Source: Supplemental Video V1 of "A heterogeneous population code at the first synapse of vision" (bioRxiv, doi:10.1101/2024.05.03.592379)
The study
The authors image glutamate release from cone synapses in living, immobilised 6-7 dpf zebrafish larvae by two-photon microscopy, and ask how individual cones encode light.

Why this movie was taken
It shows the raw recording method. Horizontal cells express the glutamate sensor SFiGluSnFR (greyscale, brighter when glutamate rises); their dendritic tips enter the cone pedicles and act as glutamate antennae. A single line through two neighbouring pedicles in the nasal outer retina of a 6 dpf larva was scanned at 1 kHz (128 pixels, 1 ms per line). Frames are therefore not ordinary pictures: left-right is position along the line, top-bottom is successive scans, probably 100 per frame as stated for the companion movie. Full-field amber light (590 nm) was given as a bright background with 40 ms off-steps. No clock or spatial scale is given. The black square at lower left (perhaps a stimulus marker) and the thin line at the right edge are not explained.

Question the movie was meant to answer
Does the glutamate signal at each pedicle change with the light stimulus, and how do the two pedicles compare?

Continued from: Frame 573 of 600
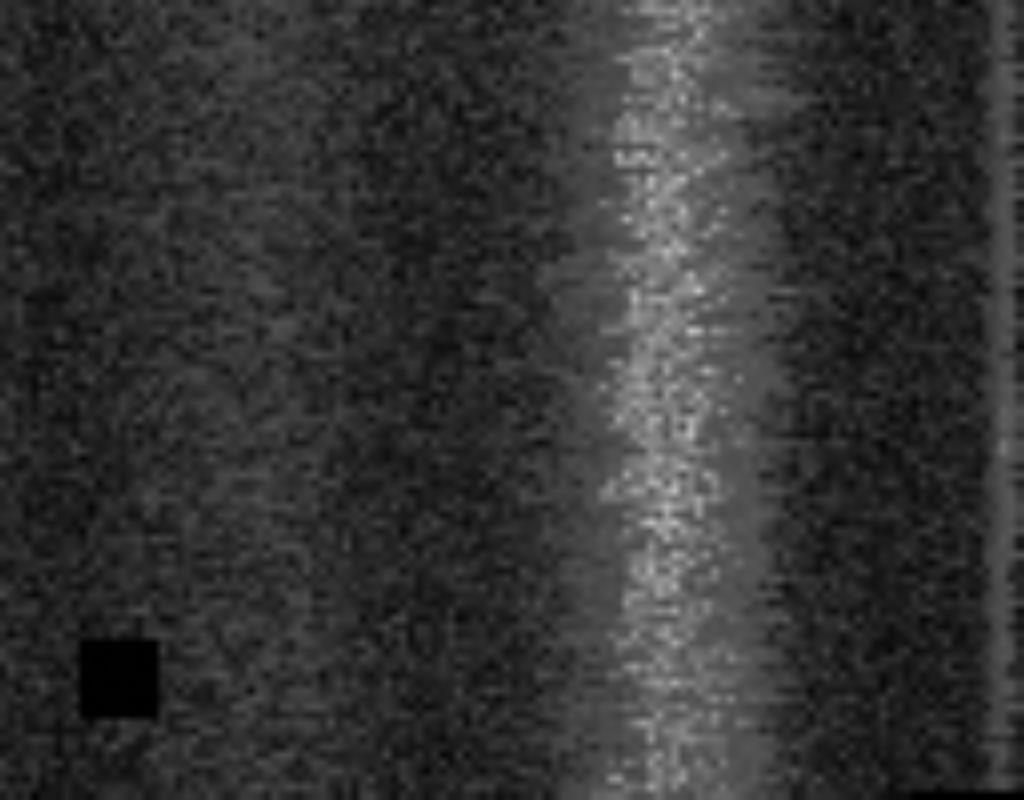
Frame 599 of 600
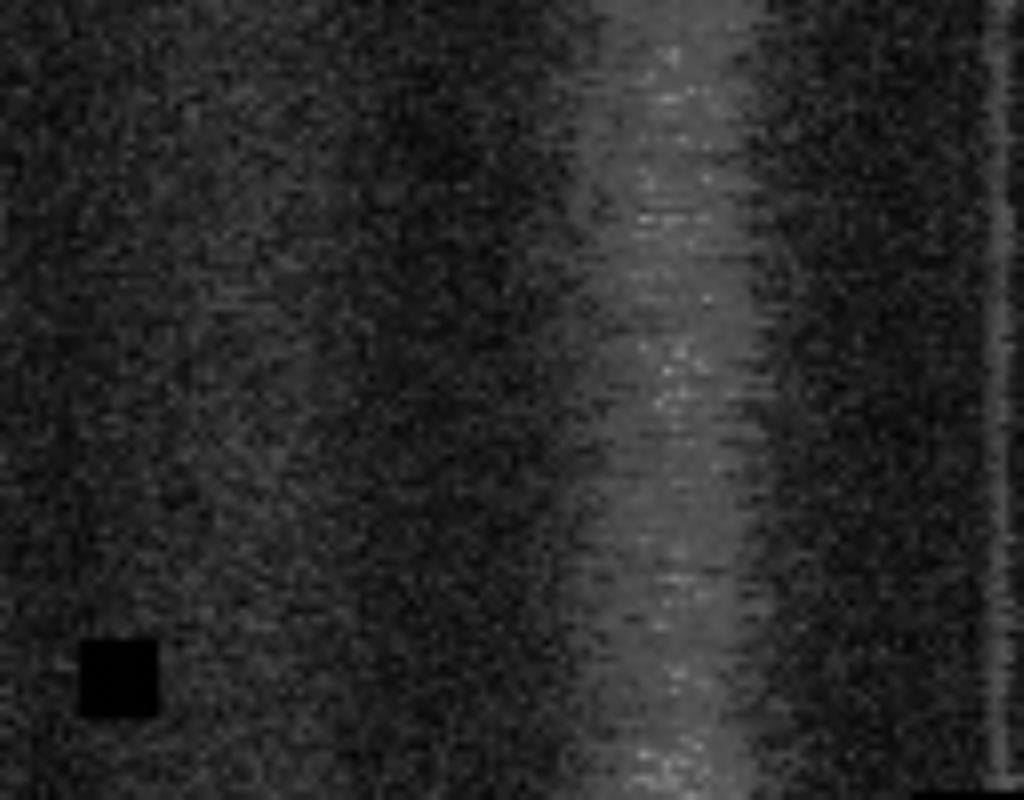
The amber-sensitive cone has settled into a lower rate of continuous release in sustained darkness, while its opponent neighbour stays suppressed. The marker is black in every sampled frame. Most of the fall after the burst is over by 577, within about 0.4 s if the line count holds, and glutamate then changes little on average for some 2 s. A fast drop followed by a plateau fits docked vesicles being spent until ribbon resupply limits release; adaptation could contribute, but steady bleaching would not level off so early.

That release is uneven: glutamate rises late in 577 and midway through 590, and in 595 it starts high, sags, then rebuilds near the end. Clusters of vesicles fusing together could produce these swells, though slight movement remains possible. The opponent cone shows no matching changes. Its faint remaining signal may be mostly unbound sensor, and the lack of recovery suggests that even this reduced release keeps horizontal cells depolarised enough to inhibit it.

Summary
Cones release glutamate at ribbon synapses in proportion to depolarisation, and SFiGluSnFR on horizontal-cell dendrites reports it inside each pedicle. Two neighbouring cones are in opposite release states throughout most of this movie. Times assume 100 lines (0.1 s) per frame.

In the opening darkness (frames 1-20), one cone releases while its neighbour falls nearly silent; the fade of both in frame 1 is probably tied to the start of recording. At frame 21, under probable amber light, the roles reverse, the first cone falling about 0.1 s before its neighbour rises. From frame 41 to 526, 98 brief dark steps come every 0.5 s. At each, the amber-sensitive cone bursts, peaking about 15-30 ms after onset; the opponent cone's release falls, usually after that onset, then recovers in light. Over the train the burst grows, while the opponent cone's release between steps drops by about a quarter and its pause lengthens. Darkness from 531 to 550 takes the first cone from burst to plateau. Steady light (551-570) restores the opponent cone. Darkness from 571 to 600 brings another burst, decline and plateau.

Horizontal-cell feedback onto the opponent cone's calcium channels probably links the two, but was not observed directly.

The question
Yes: glutamate at both pedicles changes with the stimulus, in opposite directions. Frames 381-397 show this frame by frame: the amber-sensitive cone bursts in each dark frame, and the opponent cone releases mainly between them. Frames 305, 431 and 531 show the lit and dark states. Frames 556-566 are a useful control, since neither response occurs when expected steps are absent.

The movie answers the qualitative question clearly. It answers the quantitative comparison only partly: the marker's meaning is inferred, the grey scale is compressed, sensor expression may differ between pedicles, single vesicles are not resolved, and neither cone type nor the feedback route is identified. Falls of about 50-55 ms time constant at both pedicles may be limited by glutamate clearance and the sensor; iGluSnFR signals commonly decay over 20-100 ms [PMC7255799].

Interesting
1. The opponent cone's release sags and rebuilds without a light change (384-385, 390, 425, 569). Both halves of its terminal fluctuate together, with no sideways shift and no change at the neighbour, so I am fairly sure it is synaptic; focus shifts are not fully excluded. Clustered vesicle fusion or fluctuating feedback could cause it. A glutamate-insensitive reference fluorophore, with calcium imaging in the same pedicle, would separate these.

2. The amber-sensitive cone's burst grows during the flicker. The first rise is unchanged, but a second surge appears occasionally from frame 141 and regularly by about 240, raising the peak about 1.7-fold on the displayed scale, while its sustained release in darkness stays the same. The opponent cone's pause, timed from its neighbour's onset, lengthens from about 145 to 167 ms. I am fairly sure of the growth, less of the cause: a larger ready pool, adaptation in the cone, or slight drift of the line. Imaging pedicle calcium through the same train, and recording horizontal-cell voltage, would test it.

3. Release in darkness drops with a time constant near 0.2 s to an uneven plateau (531-550 and 571-599). Docked vesicles may be spent before resupply sets the rate. I am fairly sure of the decline, less of the mechanism, since calcium adaptation or sensor effects could contribute. Varying the preceding light period and imaging pedicle calcium would discriminate.

